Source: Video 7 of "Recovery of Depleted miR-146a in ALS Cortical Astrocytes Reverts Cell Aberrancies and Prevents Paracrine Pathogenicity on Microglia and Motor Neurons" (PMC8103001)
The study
The authors culture astrocytes from the cerebral cortex of 7-day-old mice, either wild type or carrying human SOD1-G93A (mSOD1, a model of ALS). They test what raising the microRNA miR-146a, or adding the compound vinyl sulfone (VS), does to the mSOD1 astrocytes and to cells that receive their secretions.

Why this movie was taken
It belongs to a set comparing calcium in wild-type, untreated mSOD1 and treated mSOD1 astrocytes, without stimulation and with 100 µM glutamate. From the text, this one is mSOD1 astrocytes transfected with pre-miR-146a, with glutamate; the file has no descriptive caption and no label in the frames. Cells (13 days in culture) are loaded with the calcium dye Fura-2 and viewed with a 40x objective. Pseudocolour shows the 340/380 nm ratio, higher with more calcium; blue to green, yellow and red is presumably low to high. Single panel. Image pairs were recorded every 250 ms, with 5 min baseline and 10 min after glutamate; which part the movie covers, its playback speed and its scale are not given.

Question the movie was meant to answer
How does calcium behave in individual cells under glutamate: which cells change, how often and how strongly?

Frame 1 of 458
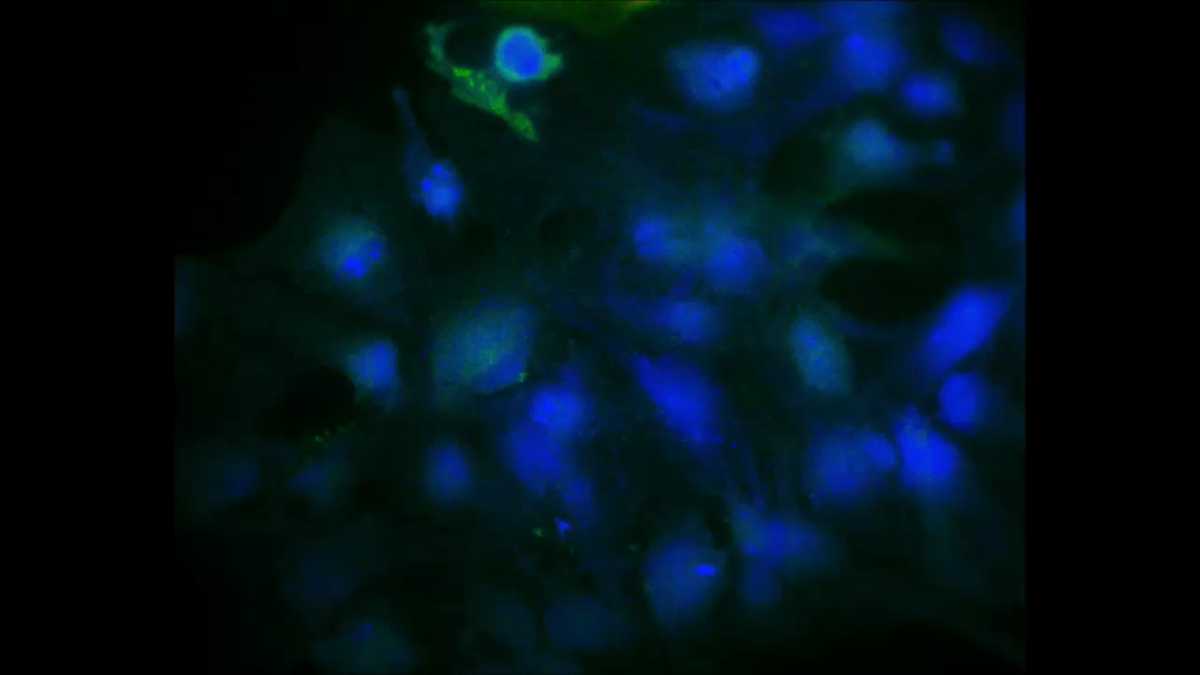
These are cortical astrocytes from 7-day-old mice carrying mutant human SOD1, grown as a nearly continuous sheet and given extra miR-146a, a microRNA that restrains NF-κB signalling in astrocytes by targeting IRAK1 and TRAF6 [PMC8120916]. Astrocytes normally hold cytosolic calcium near 100 nM by pumping it into the endoplasmic reticulum and out across the plasma membrane. Glutamate can raise it through mGluR5, whose Gq–IP3 pathway opens ER stores, with store-operated entry refilling them; ionotropic receptors and transporter-linked sodium entry may add to this. Gap junctions and released ATP can pass a rise to neighbours. The experiment asks whether miR-146a changes these responses in mutant cells; in spinal astrocytes with the same mutation, SERCA2 is reduced and store-operated entry enlarged [PMC6829245].

At this moment most cells appear to be at rest: the Fura-2 ratio is low in nearly all cell bodies, and the thin lamellae are dim. One cell cut off by the top edge of the field is already clearly raised, so activity precedes the first image. A few somata also sit slightly higher, and a rounded cell at the sheet's edge has a raised ratio in its rim and the granular process beside it. That cell could be active, stressed or dying, or hold dye trapped in organelles; one frame cannot tell. Whether glutamate is already present is also unknown.

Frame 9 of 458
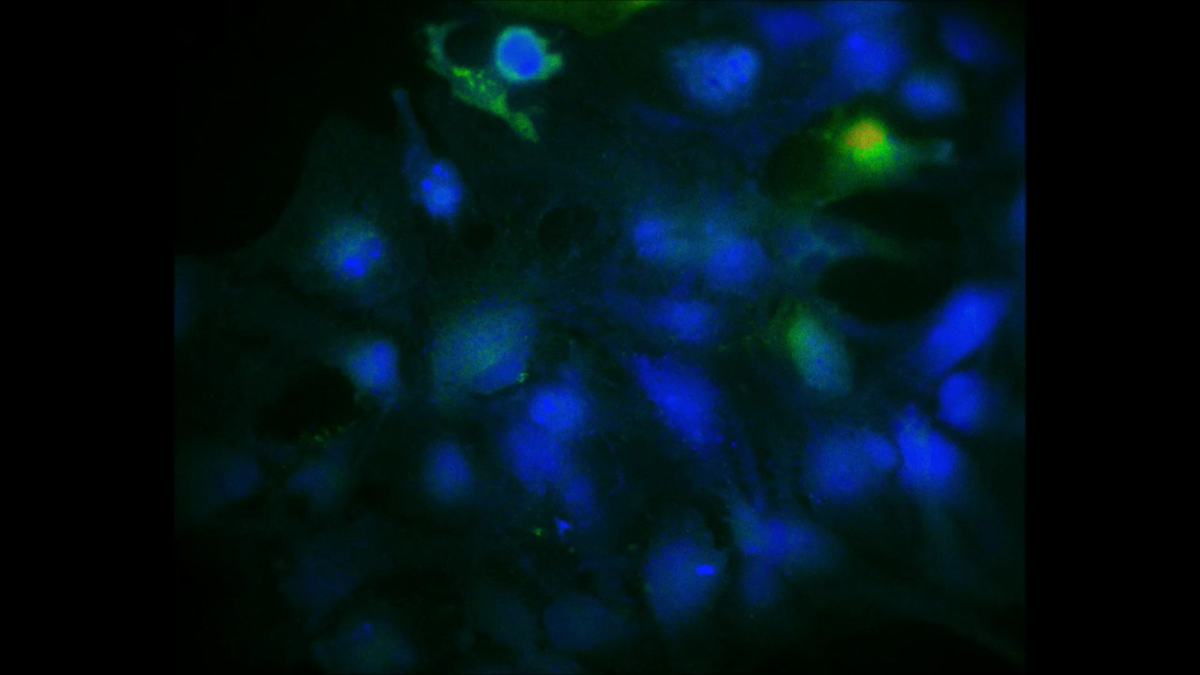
Two astrocytes have just released calcium into their cytosol, while most of the sheet stays at rest. Both were low in the preceding recorded image, as expected if IP3 receptors recruit one another through calcium-induced release from the ER; entry through membrane channels could look similar. Each image is held over many frames, so the true speed of onset is hidden. In the upper cell, the Fura-2 ratio peaks over the soma and falls off toward its short process, which has barely begun to rise. In the lower cell, only one flank of the soma and the adjoining lamella have clearly risen, so the signal is probably caught early in its spread from a local initiation site.

The cells between them remain low, which argues against a wave passing visibly from one to the other. Glutamate reaching the most sensitive cells could explain the shared timing, but so could coincident spontaneous activity. Both had a slightly raised baseline, perhaps leaving them closer to threshold, yet the similarly raised large flat cell stays silent. The cell at the top edge remains raised. The rounded edge cell's ratio is unchanged, making a brief transient there less likely.

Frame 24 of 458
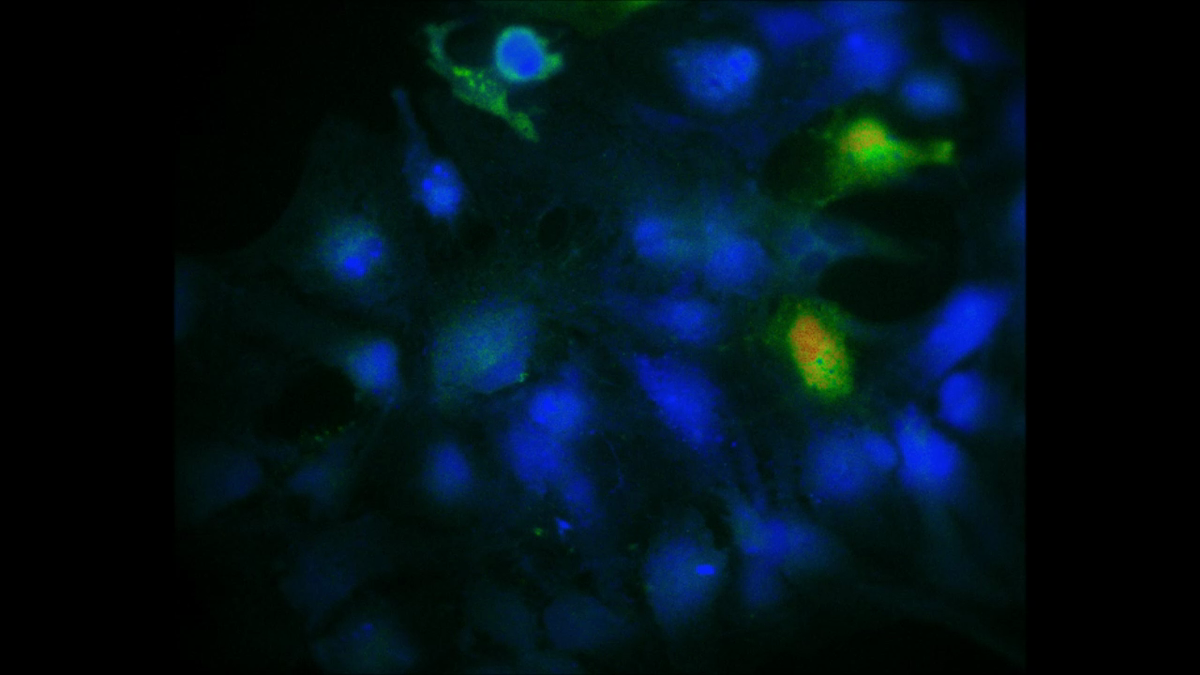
Both responding astrocytes now carry the calcium rise through most of their visible cytoplasm, and no neighbour has clearly joined them. In the lower cell, the Fura-2 ratio has climbed across the soma and is highest over an oval region that overlaps the flank that rose first but reaches well beyond it. This oval could be the nucleus, where the dye has fewer organelles to be trapped in and can report a rise differently from cytoplasm, so the highest point need not mark where release began. In the upper cell, the short process has caught up while the somatic peak has eased slightly. Release travelling from one group of IP3 receptors to the next probably carried the signal there, helped by diffusion, as SERCA and plasma-membrane pumps began clearing the soma; later local entry in the process is also possible.

The cells between and around the pair stay at baseline, so neither gap junctions nor released ATP has visibly recruited them. The large flat cell is also unchanged.

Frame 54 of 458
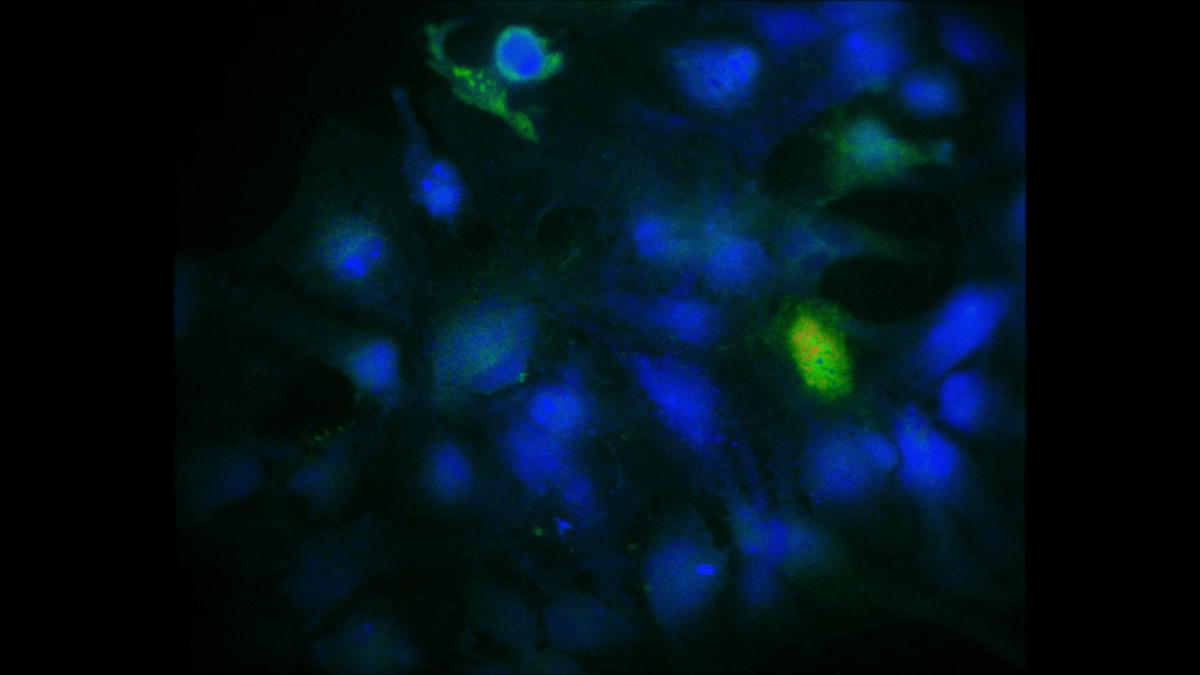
The upper astrocyte is ending its calcium transient while the lower one is still well above rest, so two cells that rose almost together are recovering at different rates. In the upper cell, the Fura-2 ratio falls throughout the soma and short process and has lost most of its rise, though it is not yet at baseline; the flanking lamella also remains above its starting level. Closing IP3 receptors and uptake by SERCA, with extrusion across the plasma membrane, would produce this kind of recovery. The lower cell has eased only modestly, and the oval region of its soma, possibly the nucleus, stays highest. It probably still has release or store-operated entry opposing the pumps, or it clears calcium more slowly; Fura-2 near saturation could also mask part of its decline.

The astrocyte cut off by the top edge of the field, raised since the first image, also falls here to a much lower ratio, so at least three cells have been active. Intervening cells stay low, so activity still looks cell by cell rather than like a sheet-wide wave.

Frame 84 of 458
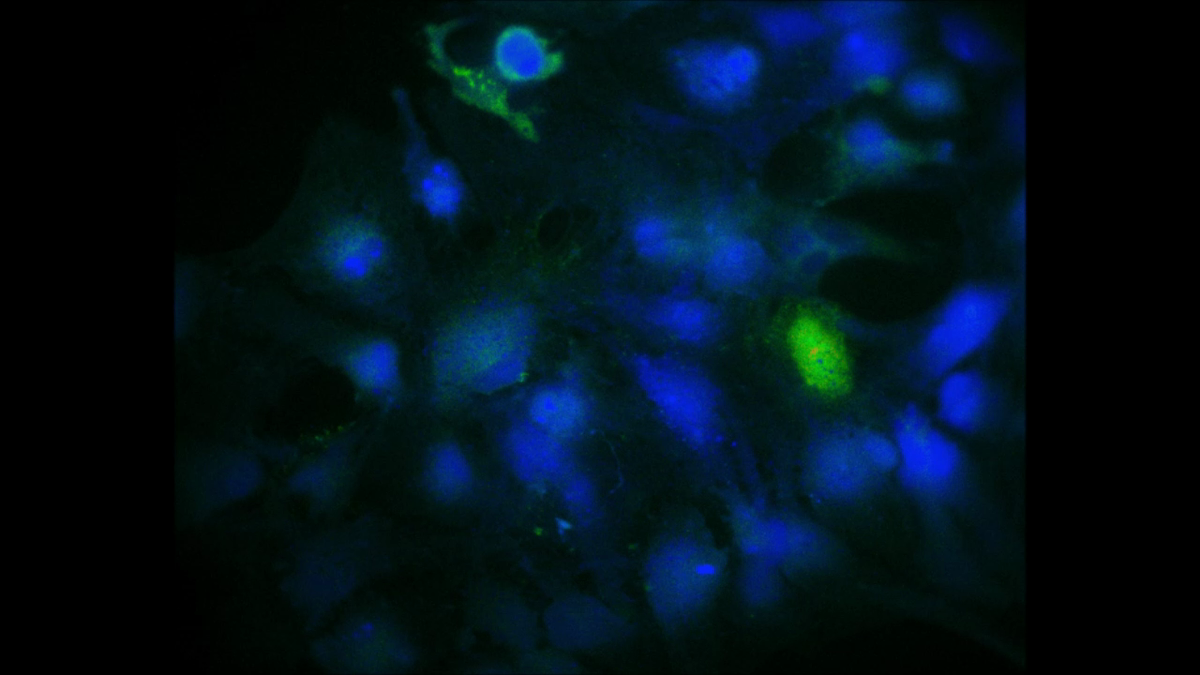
The lower astrocyte is clearing its calcium too, but far more slowly than its upper counterpart. Its Fura-2 ratio declines in small steps across the whole soma, and the oval region no longer stands out; only scattered high spots remain. SERCA and plasma-membrane extrusion are probably working against residual release, leak or store-operated entry. The upper astrocyte's soma has meanwhile returned to rest, and its adjoining lamella is back to about its starting ratio, which was higher than the soma's even before the transient.

New activity is small and local. A patch of raised ratio has appeared at the edge of an astrocyte just beyond the upper responder, while that astrocyte's soma stays low. This could be a process microdomain, with IP3 receptor release or local entry confined by nearby pumps and buffers. Fine processes near the centre of the sheet and one soma below them also rise faintly, too weakly to count as clear transients. No connected wave links these sites.

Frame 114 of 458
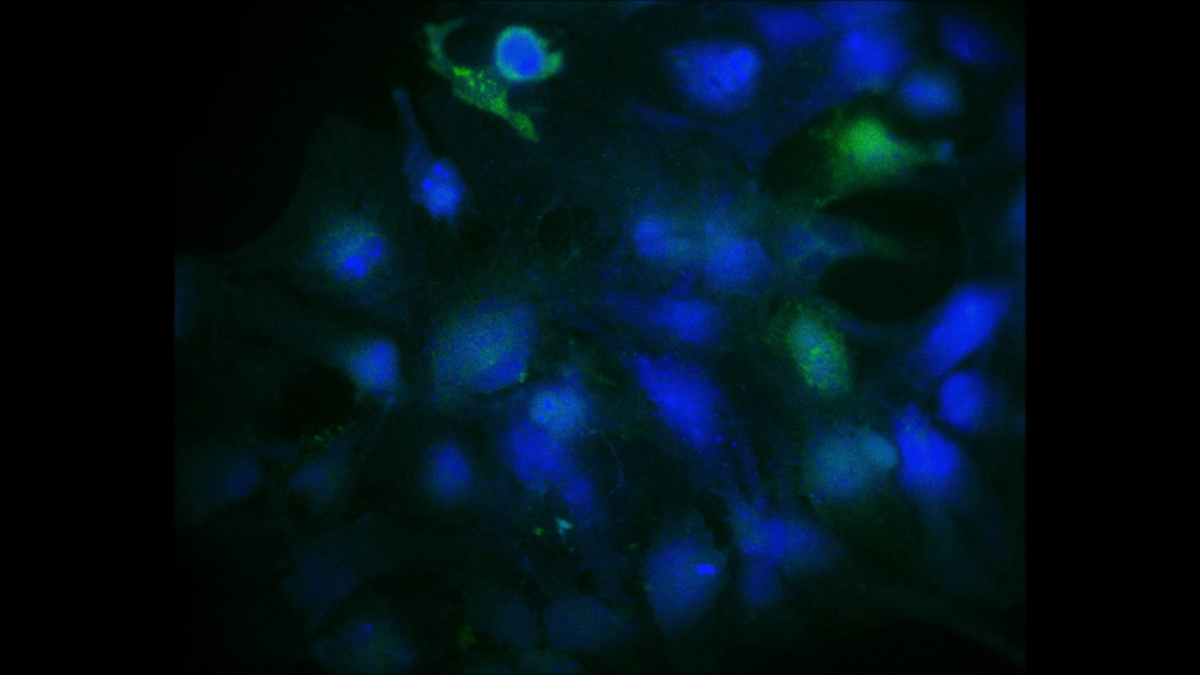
The upper astrocyte is firing again, so at least one cell in this sheet produces repeated calcium transients. Its Fura-2 ratio stays near rest until the last part of the interval, then rises across the soma and into the flanking lamella. This second rise is weaker than the first and hardly enters the short process that the first one filled, as if release were smaller or failed to regenerate that far. SERCA had probably refilled the ER enough, and IP3 receptors recovered enough, for another release; renewed entry is also possible.

The lower astrocyte meanwhile keeps declining from its plateau and then falls steeply, to a level still clearly above rest. Release or entry probably sustained the plateau until it shut down. One cell rises in the same step in which the other falls, which favours cell-autonomous timing.

The soma just below the lower responder rises modestly. Local spread through gap junctions or ATP could explain this, as could its own glutamate response. The rounded soma near the upper responder rises briefly and recovers. The patch beyond the upper responder persists and then fades without recruiting its soma, consistent with a confined microdomain, and another small patch lights up near the sheet's lower edge.

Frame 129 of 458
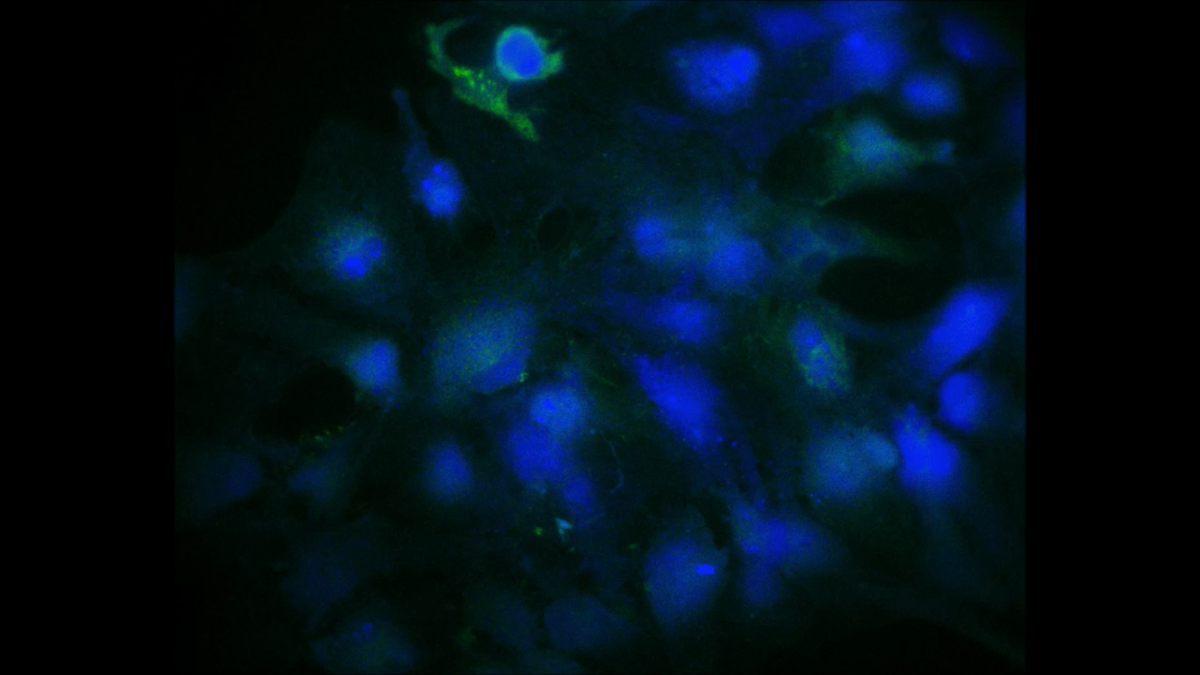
Both responding astrocytes are clearing calcium in this interval. Their Fura-2 ratio holds while one image is displayed and then falls in both cells in the next. In the upper cell, the second transient drops across the soma to slightly above rest, with the flanking lamella also still slightly raised. In the lower cell, the soma comes down close to rest; an oval, probably nuclear, is now its lowest part, and granular high spots persist around it. SERCA and plasma-membrane extrusion have probably overtaken release and entry in both. The granules could be calcium near organelles or dye trapped inside them. The rounded edge cell keeps its ratio, so a change in overall signal is unlikely; held images hide how fast the falls really were.

That both cells fall together does not make them synchronous: the upper one had just fired its brief second transient, while the lower is ending a single long one. The modestly raised soma below the lower responder loses about half of its rise, and the small soma beside the large flat astrocyte also dips.

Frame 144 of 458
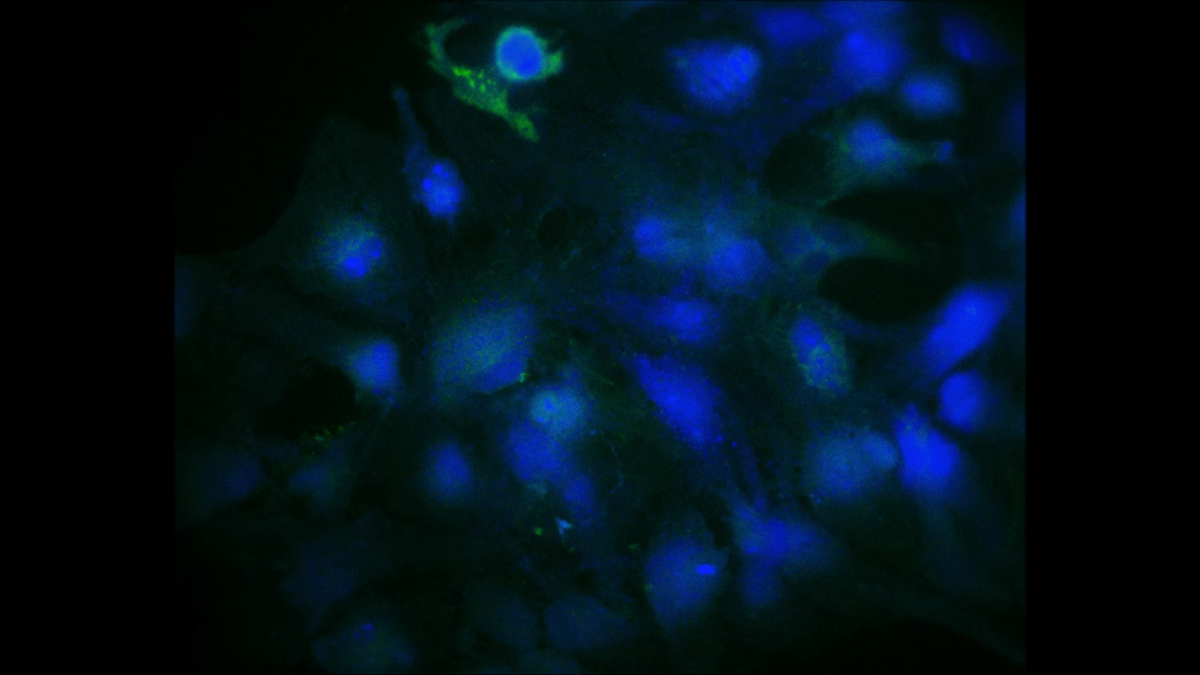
Both main responders finish clearing calcium, while a different astrocyte begins a modest rise. In the upper cell, the Fura-2 ratio falls across the soma and the process tip to resting level; the flanking lamella also returns to its own resting ratio, which is normally higher than the soma's. The lower cell eases more weakly and keeps its granular pattern around the low oval that is probably the nucleus. Pumping into the ER and out of the cell still appears to outweigh release in both, and the soma below the lower responder declines slightly too.

The newly rising cell is the small soma beside the large flat astrocyte, which had already brightened faintly between frames 84 and 114 before dipping. Its ratio rises over most of the cell body but stays far below the earlier peaks, consistent with weak IP3-driven release or slow entry. The large flat cell and the cells lying between this soma and the earlier responders do not rise, so a separate, cell-autonomous response seems likelier than a travelling wave.

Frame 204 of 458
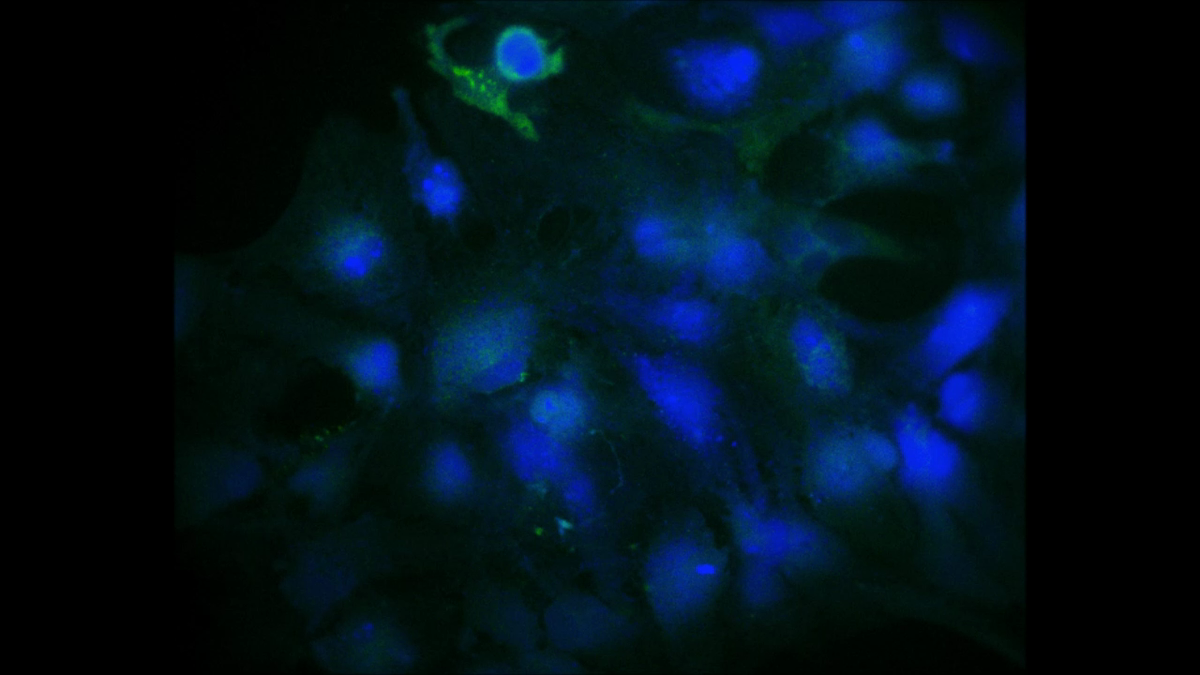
The most distinct new calcium activity is now in the astrocytes' thin extensions rather than their cell bodies. The lamella bordering the gap beside the upper responder stays near rest for most of the interval. Its Fura-2 ratio then rises clearly by frame 189, and the rise reaches further along a slender process as the part beside the gap begins to fade. This order suggests a signal travelling along the process, probably by IP3 receptor release passed from site to site; sequential local entry could also produce it. The nearest soma stays low, so this may be a process-restricted event, although its owner is uncertain and the parent soma may be elsewhere.

The two main responders show no third somatic transient. A rounded soma nearby rises faintly and recovers, and another beyond the upper responder becomes slightly raised late. The small soma beside the large flat astrocyte dips, rises and dips again at a low level, more like weak repeated release than a perfectly steady entry. Beyond its neighbour, a small extension also rises late.

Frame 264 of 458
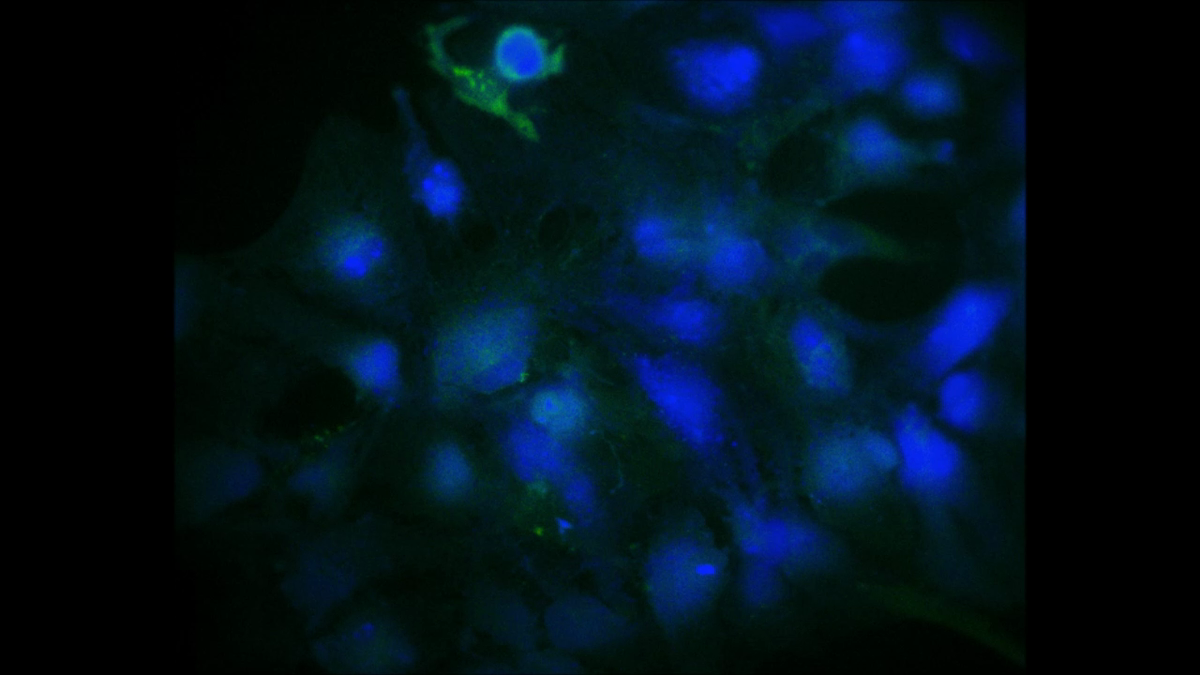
One astrocyte fires a calcium transient through its soma, lamella and slender process, which identifies it as the probable owner of the process signal seen at frames 189–204. That first signal fades in the process and partly in the lamella; at frame 234 the Fura-2 ratio climbs again, more strongly, along a continuous path from the soma beyond the upper responder to the lamella beside the gap. This soma was already slightly raised at frame 204, so the earlier signal was probably a weaker or partial release, and the later one crossed the threshold for regenerative IP3 receptor release. The soma recovers before the lamella, perhaps through stronger local clearance or lingering entry in the lamella. By frame 264 the soma is at rest while the lamella is still modestly above its original level.

As this transient declines, a distant soma near the small gap rises modestly at frame 249 together with what looks like its broad adjoining lamella, where the rise is stronger, then both begin fading. The cells between stay low, favouring separate timing over a visible wave. The small extension that rose at 204 brightens further and falls without its neighbouring soma. Late on, a faint rise appears in an extension at the sheet's lower edge. Neither main responder fires again.

